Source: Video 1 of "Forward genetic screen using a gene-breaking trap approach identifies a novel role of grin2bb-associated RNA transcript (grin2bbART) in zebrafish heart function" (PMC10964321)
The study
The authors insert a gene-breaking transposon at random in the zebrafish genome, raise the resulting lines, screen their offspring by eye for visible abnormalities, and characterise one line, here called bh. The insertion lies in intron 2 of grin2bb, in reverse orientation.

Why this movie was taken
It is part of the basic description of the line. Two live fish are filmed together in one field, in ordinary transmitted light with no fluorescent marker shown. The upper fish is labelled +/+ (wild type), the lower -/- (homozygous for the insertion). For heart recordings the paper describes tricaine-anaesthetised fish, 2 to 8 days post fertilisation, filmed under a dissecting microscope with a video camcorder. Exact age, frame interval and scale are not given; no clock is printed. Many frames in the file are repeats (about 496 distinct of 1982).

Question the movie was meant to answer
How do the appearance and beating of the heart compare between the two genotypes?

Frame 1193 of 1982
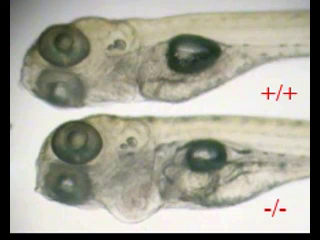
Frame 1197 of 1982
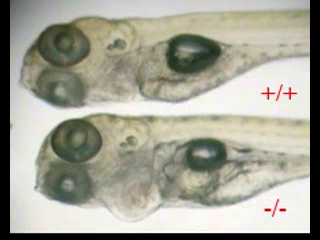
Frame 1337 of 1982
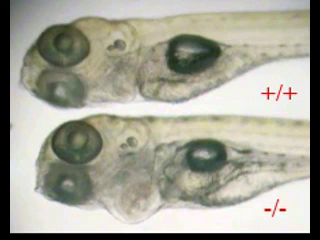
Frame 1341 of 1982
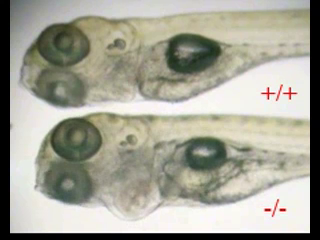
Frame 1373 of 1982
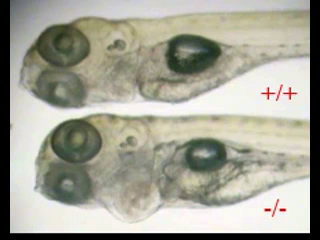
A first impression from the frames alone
Whole heart falls silent for about 45 wild-type beats and then restarts by itself. Seen: after the contraction near 1153 neither region pulses until about 1645, while the wild-type heart keeps beating in the same dish. A similar silence already in progress ends near 233. At both restarts the rear patch shrinks first and alternation with the lower region follows. Established: activation normally runs from the inflow through atrium to ventricle, so joint silence points upstream of the chamber boundary. Inference: failure of impulse formation or exit at the inflow. Two silences in one short film suggest recurrent arrest rather than simple slow beating, and the background gives no reason to expect this from an NMDA-receptor subunit gene.

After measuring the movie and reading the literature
Mutant fish heart stops, then restarts unaided
In one filmed mutant fish the heart stops for about 45 beats of its normal neighbour and then restarts by itself; this is real, and the authors already describe such pauses in this line.

Each heartbeat normally starts at the inflow end and passes through the atrium to the ventricle. In this film one mutant heart stops completely and later restarts with no visible trigger.

The stop is real. With each fish registered on its head, motion in both parts of the mutant heart falls from about 7-8 to about 2, the level of its ear and yolk, while the one wild-type heart in the same frames keeps beating. The filmed pause runs from 1153 to 1645, about 45 wild-type beats. Another is under way at the start and ends at 233. So two of two claimed silences are present, in one fish.

The cause is untested. Both regions stop and resume together, which points upstream of the boundary between chambers. The reader also said the rear patch leads. That is only partly so: in two of two restarts it peaks first, but both patches leave baseline in the same sampled frame. Order at onset is unresolved, chambers are unlabelled, and no movie resolves the pacemaker. Failed firing, failed exit and a briefly inexcitable heart remain possible, as does a contribution from the anaesthetic, though the sibling shares the dish.

The event repeats in one of five other movies opened: Video8, probably a calcium recording of a mutant, falls silent between 1205 and 1589 and restarts in the order of an ordinary beat. It is absent from Videos 2 and 3 (too short to count), from Video5, and from Video6, a slow, probably mutant heart. Pauses are therefore not constant.

The authors report it outright: mutant hearts 'ceased to beat' for 10 s to a minute and resumed. Figure 2B shows a flat ECG stretch and 8G a flat calcium stretch. Figure 6 shows that removing the insertion lowers the share of embryos with the cardiac phenotype, 129/500 to 25/200, without counting pauses. All supplements' text was read and adds no rhythm data. Comparable arrests are known in other zebrafish lines.

Little is left as new. The heart beats faster just after the pause than just before in two of two pauses, but gradual slowing into the pause holds in only one of two, and post-pause runs do not slow significantly, so a fatiguing pacemaker is unlikely to be established here. In this fish, pauses account for much of the slow average rate: about two thirds of wild type while beating, 43% overall. Both need many genotyped fish.

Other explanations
1. Frozen, repeated or spliced frames: <1%; the wild-type heart beats in the same frames.
2. Focus or drift: <2%; ear and yolk stay at their usual level.
3. Atrioventricular block with a beating atrium: about 5%; rear patch as still as the ear, weak deep motion below 320x240 resolution not excluded.
4. Loss of excitability of the whole heart muscle, with a firing pacemaker: about 12%; the tied onset does not exclude it. Untested.
5. Tricaine as a contributor in a susceptible heart: about 25% (overlaps the main explanation); sibling in the same dish is unaffected, but no drug-free control. Methods state 4 mg/mL against 100 ug/mL in PMC7367351; could be a stock figure.
6. Vagal/reflex pause: about 10%; no atropine test.
7. Overdrive suppression: disfavoured; in the 1 run filmed up to arrest the mutant was slowing.

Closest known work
Nearest: the source, PMC10964321 (opened, parts): same line, same pause, with ECG and calcium traces. Left as new: only beat-interval details, weakly supported.
PMC9642998 (opened, passages): gene-breaking lines, e.g. dnajb6b, with sinus arrest on adult ECG; different gene and age.
PMC7367351 (opened, passages): sinoatrial pauses/arrests (>2 s) in 2- and 5-day fish, more frequent with hcn4 mutation; different gene, shorter criterion.
PMC4335124 (opened, passages): dlst mutant with slow rate from pacemaker failure; sustained slowing, not long arrests.
PMC11318722 (abstract only): sinus pauses in anti-NMDA-receptor encephalitis; a lead only.

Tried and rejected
Repeated/spliced frames. Drift or focus, by ear and yolk controls. Hidden beating in heart or inflow edge (no excess). My earlier statement that the heart slows before the pause in two recordings: withdrawn, Video8 does not show it. My earlier wording that the rear patch moves first: narrowed to peaks first, since onset is tied. Cross-correlation lag as a test of chamber order: uninformative at this sampling. Principal-component beat count in Videos 5 and 6 failed because of drift; motion trace used. Wild-type aliasing would require an implausibly fast heart (inference). Searches found no other NMDA-receptor heart pause in zebrafish larvae.

